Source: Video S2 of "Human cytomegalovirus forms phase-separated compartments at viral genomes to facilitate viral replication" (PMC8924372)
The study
The authors ask how HCMV builds the nuclear compartments where its DNA is replicated, and what physical properties the viral UL112-113 proteins, a component of them, have.

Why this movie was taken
To test the compartments with 1,6-hexanediol, an alcohol that inhibits weak molecular interactions. MRC-5 human lung fibroblasts were infected (MOI 1) with HCMV carrying mNeonGreen fused to UL112-113, for 24 h (signal called pre-replication compartments) or 48 h (called replication compartments). Grey/white is mNeonGreen-UL112-113; the yellow line is the nuclear boundary. Live spinning disk imaging: 2% 1,6-hexanediol for 90 min (pulse), then fresh medium for another 30 min (chase). One nucleus is shown at a time. The first and last frames appear to show different nuclei, so the file probably joins several sequences and the printed clock (minutes) may restart; which sequence is which is inferred. No scale bar is visible in the first and last frames.

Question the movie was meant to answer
What, if anything, happens to the UL112-113 signal during the treatment and after its removal, and does it depend on the stage of infection?

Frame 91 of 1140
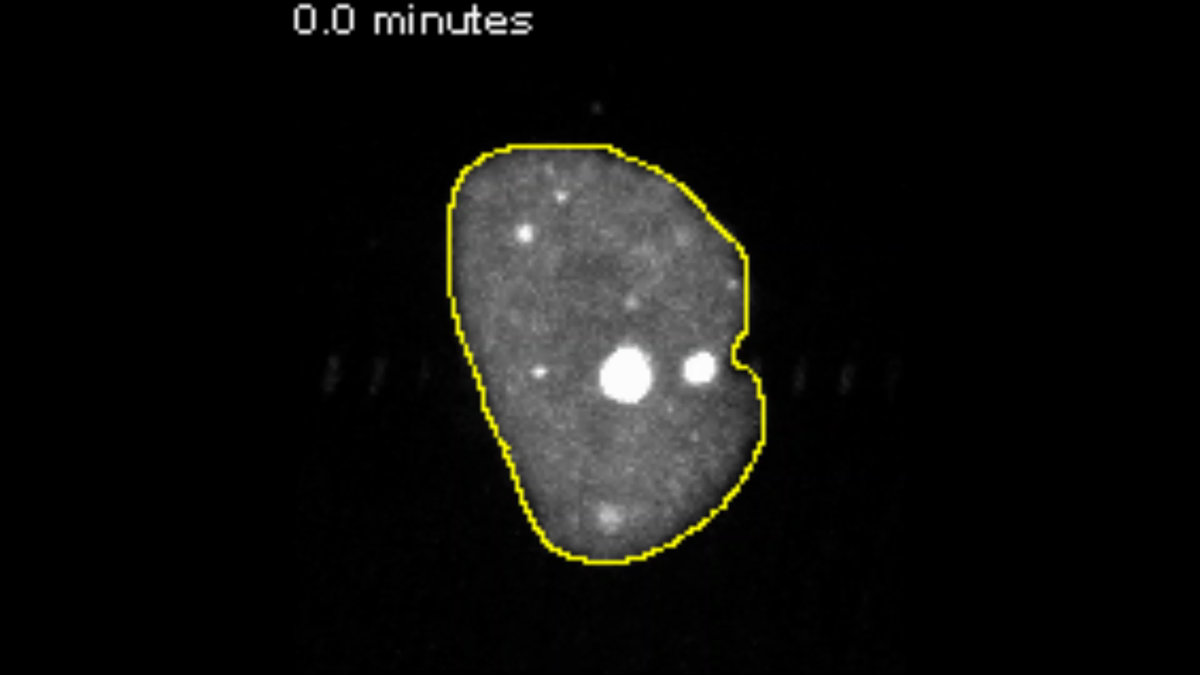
This fibroblast nucleus carries HCMV, whose early UL112-113 proteins are spread through the nucleoplasm and also concentrated in a few compact bodies. The UL112-113 locus is known to encode several phosphoproteins by alternative splicing; they bind one another and DNA, and help recruit viral replication factors such as the polymerase accessory protein UL44 to viral genomes (PMC9147375). The compartments have no membrane, so something must hold the protein at high local concentration: many weak protein-protein contacts, firmer binding to viral DNA, or both. Hexanediol tests the first, since it weakens hydrophobic contacts in particular, though it can also disturb chromatin and enzymes.

At 0.0 minutes, mNeonGreen-UL112-113 fills the nucleus at a moderate level and is strongly enriched in two nearly circular bodies of unequal size, with several much smaller foci scattered around them. Round outlines fit liquid-like bodies shaped by surface tension, but shape alone cannot prove fluidity, and saturation hides any internal structure. The opening title places this pulse at 24 hpi, and a few separate round bodies are what pre-replication compartments should look like. The diffuse protein may be a pool that exchanges with the bodies. This is the baseline: if weak contacts hold the bodies together, hexanediol should release their protein into that pool.

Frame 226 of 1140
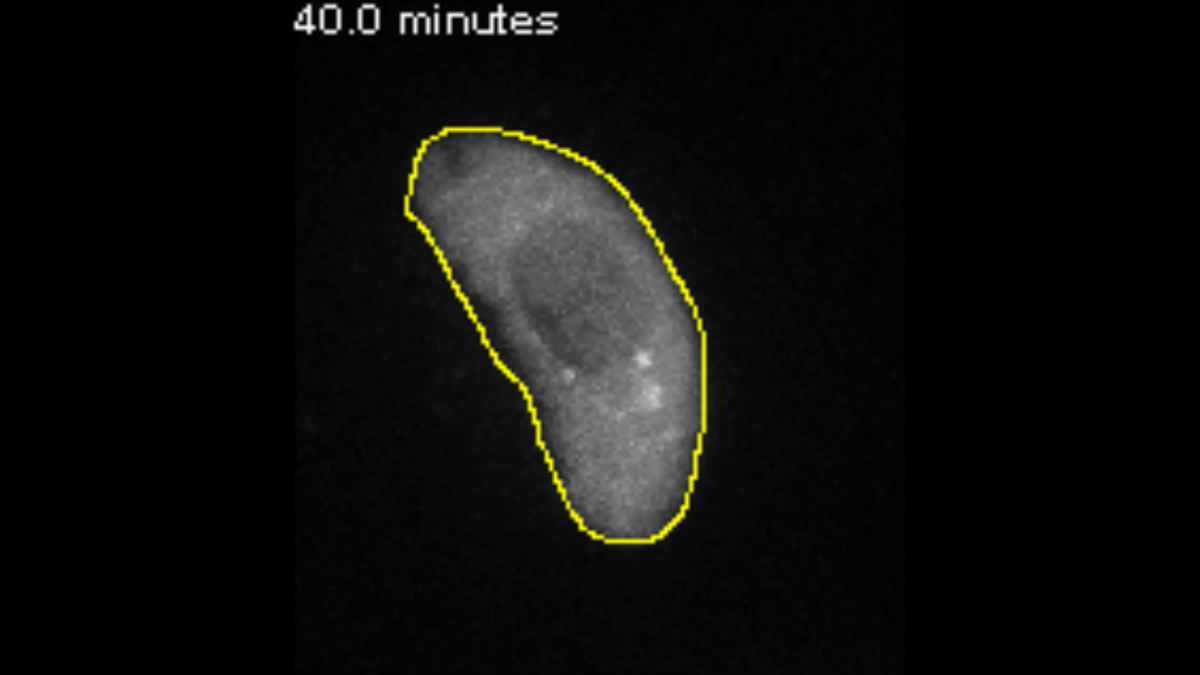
Hexanediol is dissolving the UL112-113 bodies, which supports weak contacts as an important part of what holds them together. The smallest foci are mostly gone by 5 to 15 minutes, while the two large bodies are smaller within 5 minutes and already irregular by 10 to 15. The smaller one then shrinks to a point-like focus, and the larger collapses between 25 and 30 minutes, leaving only faint foci and a granular patch at 35 to 40. Large bodies probably last longer because they hold more protein per unit of surface, though saturation may hide early loss from their interiors. The faint remnants could be protein bound to viral DNA.

The nucleus loses about a third of its projected area within 5 minutes, perhaps from osmotic stress, then partly re-expands by 20 to 30. Its diffuse signal follows the opposite course, rising by about a quarter up to 15 minutes and returning to the starting level by 30, just as the large bodies disappear. Shrinkage can therefore explain much of the rise, and the released protein is not directly seen as a gain in the pool; it may be diluted, out of focus or bleached. From 30 minutes an oval region poor in UL112-113 appears and enlarges; it may be a nucleolus, or reflect a focus shift or drug-altered nuclear structure. A focus shift could also make the last loss look more abrupt than it was, since remnants are clearer at 40 minutes than at 35.

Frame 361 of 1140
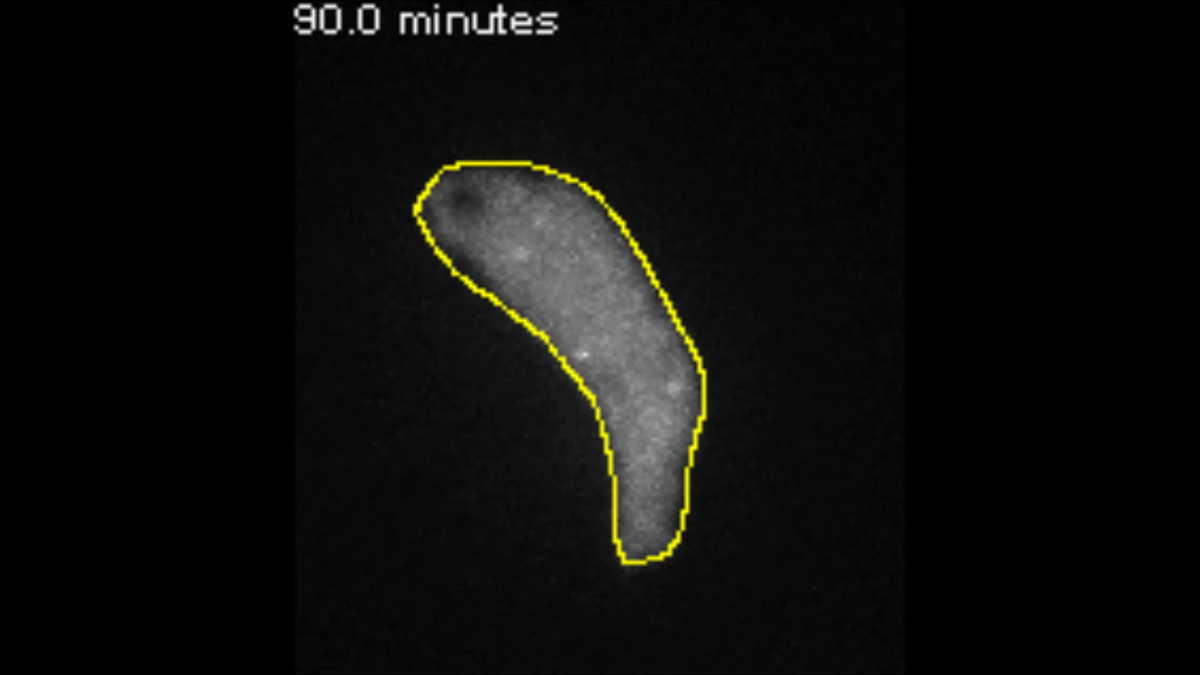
UL112-113 stays dispersed through the rest of the hexanediol pulse, and what remains of its large assemblies is lost slowly. After most of the large-body signal went within about 30 minutes, the residue takes another 50. At the large body's site a granular patch lasts to about 75 minutes and blends into the nucleoplasm by 80 to 90. A compact neighbour, near the smaller body's site, lasts to about 85 minutes and is faint at 90, when two other tiny foci are also visible. This slow tail suggests a more resistant fraction, perhaps protein held on viral DNA. From 50 to 55 minutes several small foci become visible in the opposite half of the nucleus and come and go until 85. They may only have entered focus, but long hexanediol exposure can itself cause off-site clustering of other condensate proteins (PMC8369800), so they need not be survivors.

The large oval poor in UL112-113 fades by 50 minutes and is gone by 55 to 60, which makes a stable nucleolus less likely than a focus shift or transient deformation. A smaller poor pocket near one nuclear tip, present from about 40 minutes, persists to 90 and is the better candidate for a nucleolus or a local thinning. The nucleus narrows and bends further, losing about 30% of its projected area from 40 to 90 minutes while the diffuse signal hardly rises. Some protein may therefore be out of the focal plane, bleached or lost from the nucleus; in yeast, hexanediol opens the nuclear pore barrier (PMC10376917). Washout will test whether the dispersed protein can still assemble.

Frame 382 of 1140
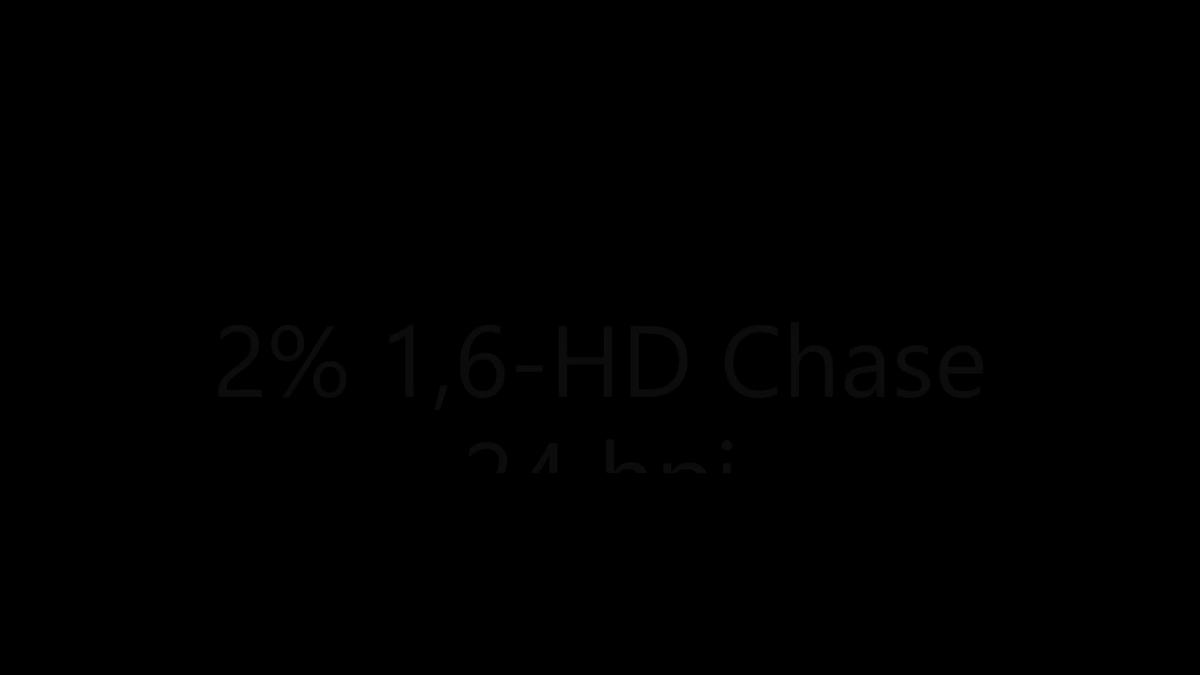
No nucleus is visible here, so the system shows nothing new. The title card announces the chase at 24 hpi, so the next sequence follows the same stage as the pulse just seen.

The next sequence should test reversibility. Hexanediol is small and should leave the cell quickly once the medium is replaced. If UL112-113 remains intact and above the concentration it needs to condense, its weak contacts should re-form and bodies should reappear within minutes, either at new places or on viral genomes that act as seeds. If the protein stays dispersed, 90 minutes of drug may have damaged the cell, altered the protein or disrupted the DNA scaffold. Assembly could already begin during the medium change, before imaging resumes.

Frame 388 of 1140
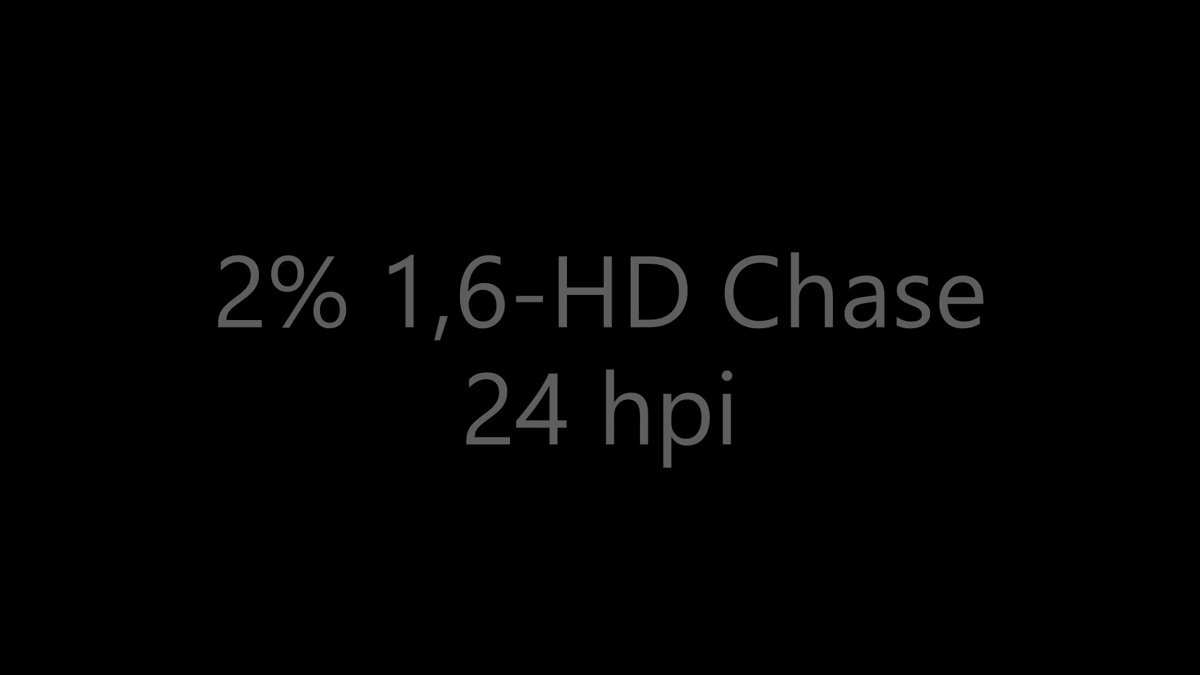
The infected cell is still out of view, so this interval says nothing about whether UL112-113 reassembles. The title card is now fully legible and only confirms that the chase sequence belongs to the 24 h stage.

One point will help in reading that sequence. Thirty minutes is short for a cell to make, fold and import much new protein, and mNeonGreen also needs some minutes to mature, so any bodies that return early would be built mainly from UL112-113 already dispersed in the nucleoplasm. A fall in the diffuse signal as bodies grow would support this, provided the nucleus does not also swell back after washout, which would dilute the diffuse protein by itself. The bent outline of the nucleus at 90 minutes should show whether the same cell is being followed.

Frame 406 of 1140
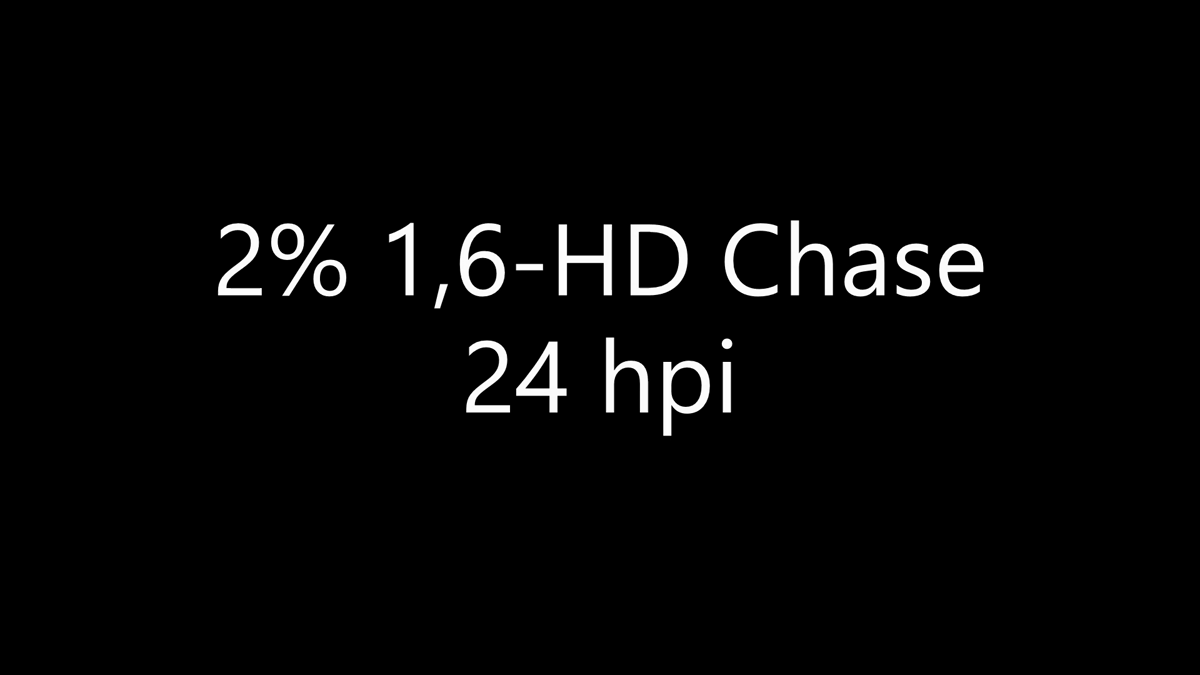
The infected nucleus is still out of view behind the title card, so these frames neither support nor weaken the idea that dispersed UL112-113 can reassemble after hexanediol is removed.

The pattern of any return will matter as much as whether it happens. If UL112-113 condenses from the nucleoplasm by itself, many small foci should probably appear throughout the nucleus at about the same time, then become fewer and larger as they fuse or as small ones lose protein to large ones. If viral genomes seed assembly, bodies should return at a few fixed places, perhaps near the sites of the original two, although the bending of the nucleus makes positions hard to match. The two routes can also combine, and this marker alone does not show where the viral DNA is.

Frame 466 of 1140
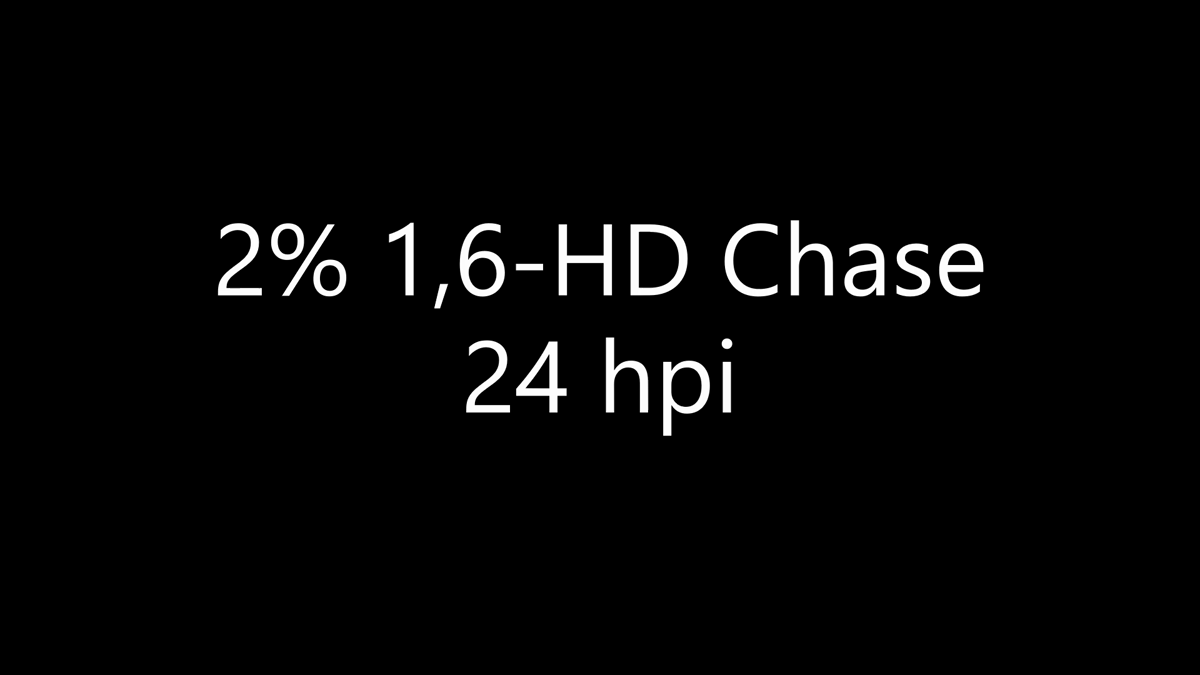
The infected nucleus is still hidden behind the unchanged 24 hpi chase title, so these frames give no new evidence about UL112-113. The title's duration also says nothing about how long the cell has been in fresh medium; only the clock in the next sequence can time recovery.

The chase will also help interpret the loss already seen. UL112-113 that had only dispersed should still be in the nucleus and able to gather again, whereas protein that had been degraded or had leaked out would leave too little to rebuild the bodies within 30 minutes. The signal still spread through the nucleus at the end of the pulse favours dispersal, but saturation of the original bodies prevents a simple before-and-after account of the total protein. Even full recovery would show reversible assembly rather than prove that the bodies are liquid.

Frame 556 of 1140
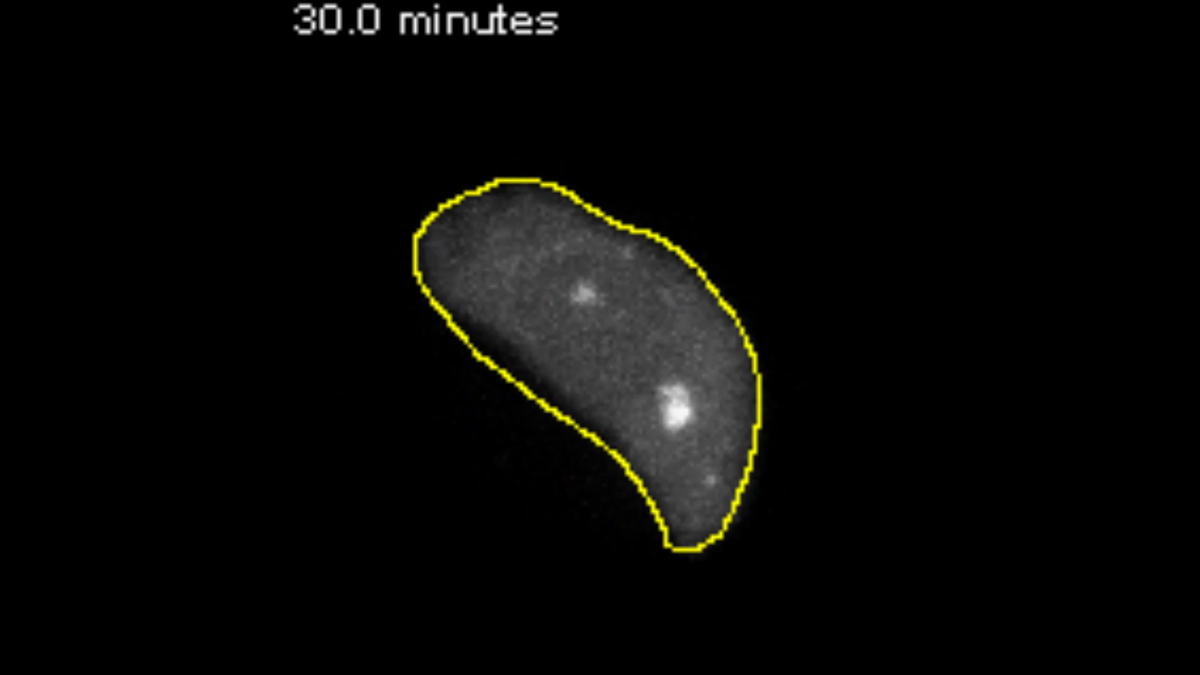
UL112-113 gathers again soon after hexanediol is removed, so the protein that remained in the nucleus kept its ability to assemble. At 5 minutes it is mostly diffuse and grainy, with weak concentrations at two sites; by 10 minutes both hold compact, bright bodies. The nuclear signal as a whole stays within about 5% throughout, which favours reuse of the dispersed pool over new synthesis. The diffuse level falls by about a quarter by 10 minutes, but the nucleus grows by about a fifth in the same time, so dilution explains most of that drop and recruitment the rest. The bent nucleus fits the same cell.

The larger body forms where the last granular patch of the original large body lay, which favours seeding by a viral genome or an undissolved remnant. The second does not re-form at the original smaller body's place, where only a faint focus shows at 5 to 10 minutes; it grows in the opposite half of the nucleus, near a small focus seen on and off during the pulse. Protein can therefore redistribute between sites. The larger body is elongated at 15 minutes and irregular from 20, possibly from merging bodies or a DNA scaffold.

Recovery does not simply continue: the smaller body almost vanishes at 25 minutes and is partly back at 30, while the larger one is dimmer at both times. Most nuclear widening came earlier, while the bodies were growing, so dilution is a poor explanation. The return of the smaller body suggests that focus contributes, though some real loosening is possible.

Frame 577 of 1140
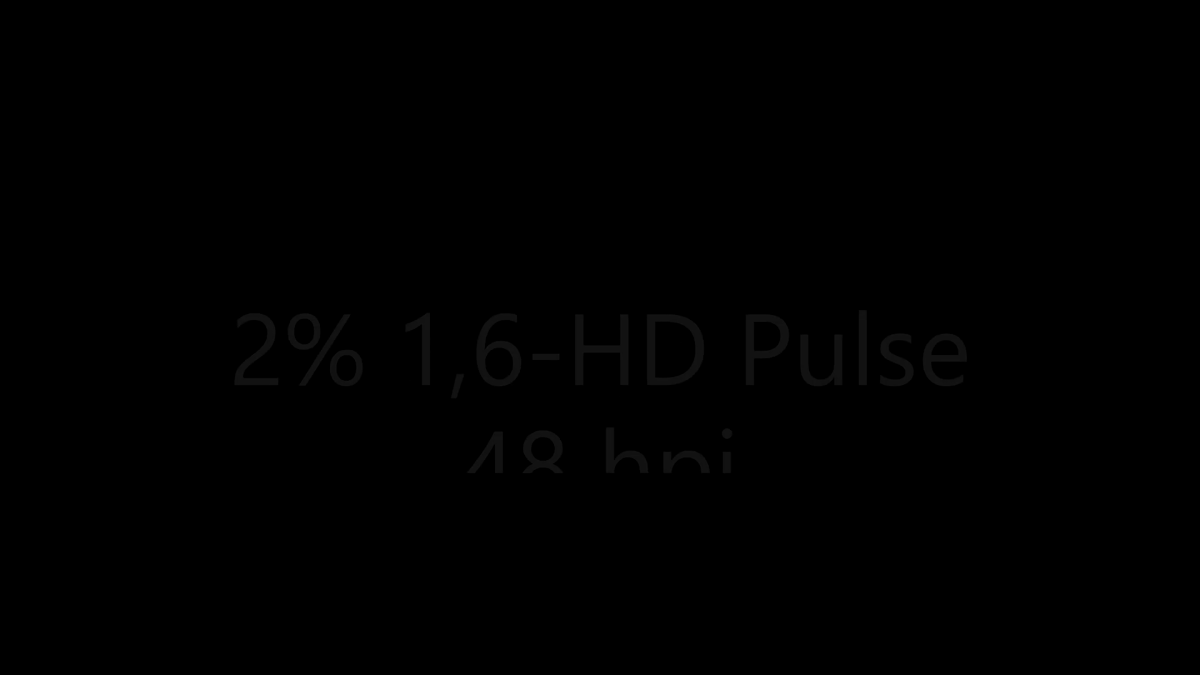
No infected nucleus is visible here; the title announces the hexanediol pulse at 48 hpi, so the 24 h test has ended with UL112-113 regathered at two main sites, one of them faint again after an earlier peak and neither as round as at the start.

The 48 h stage asks whether the same protein is held differently once infection has advanced. From other work, HCMV DNA synthesis is well under way by then, and replication compartments are larger, less round and rich in viral DNA and its replication proteins (PMC9147375). If UL112-113 still depends mainly on weak contacts, it should disperse again. If it is now held largely by DNA or DNA-bound partners, much of it should stay in place, perhaps after losing a loosely held fraction. Slower loss alone would be ambiguous, because a larger body or more protein could also delay dissolution. One nucleus per stage also cannot separate infection stage from variation between cells.

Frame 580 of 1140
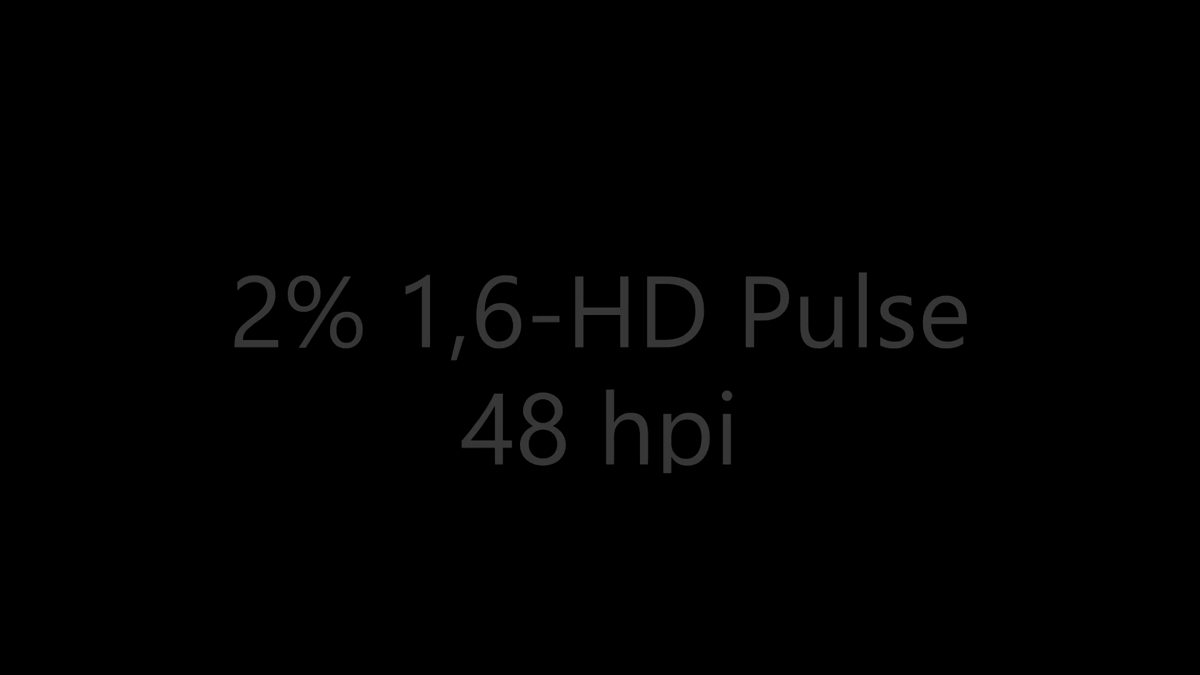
The infected nucleus is still out of view behind the 48 hpi pulse title, so these frames say nothing yet about how the later compartments respond to hexanediol.

The untreated nucleus at the start of the next sequence will matter as much as the response. If replicating viral DNA and its bound proteins now shape the compartment, UL112-113 may outline a large, irregular or internally uneven body instead of small round ones. The nucleus is also a useful internal control: if it narrows early, as at 24 h, that would suggest the drug reached and stressed this cell too, so any UL112-113 that stays in place would be harder to blame on poor exposure.

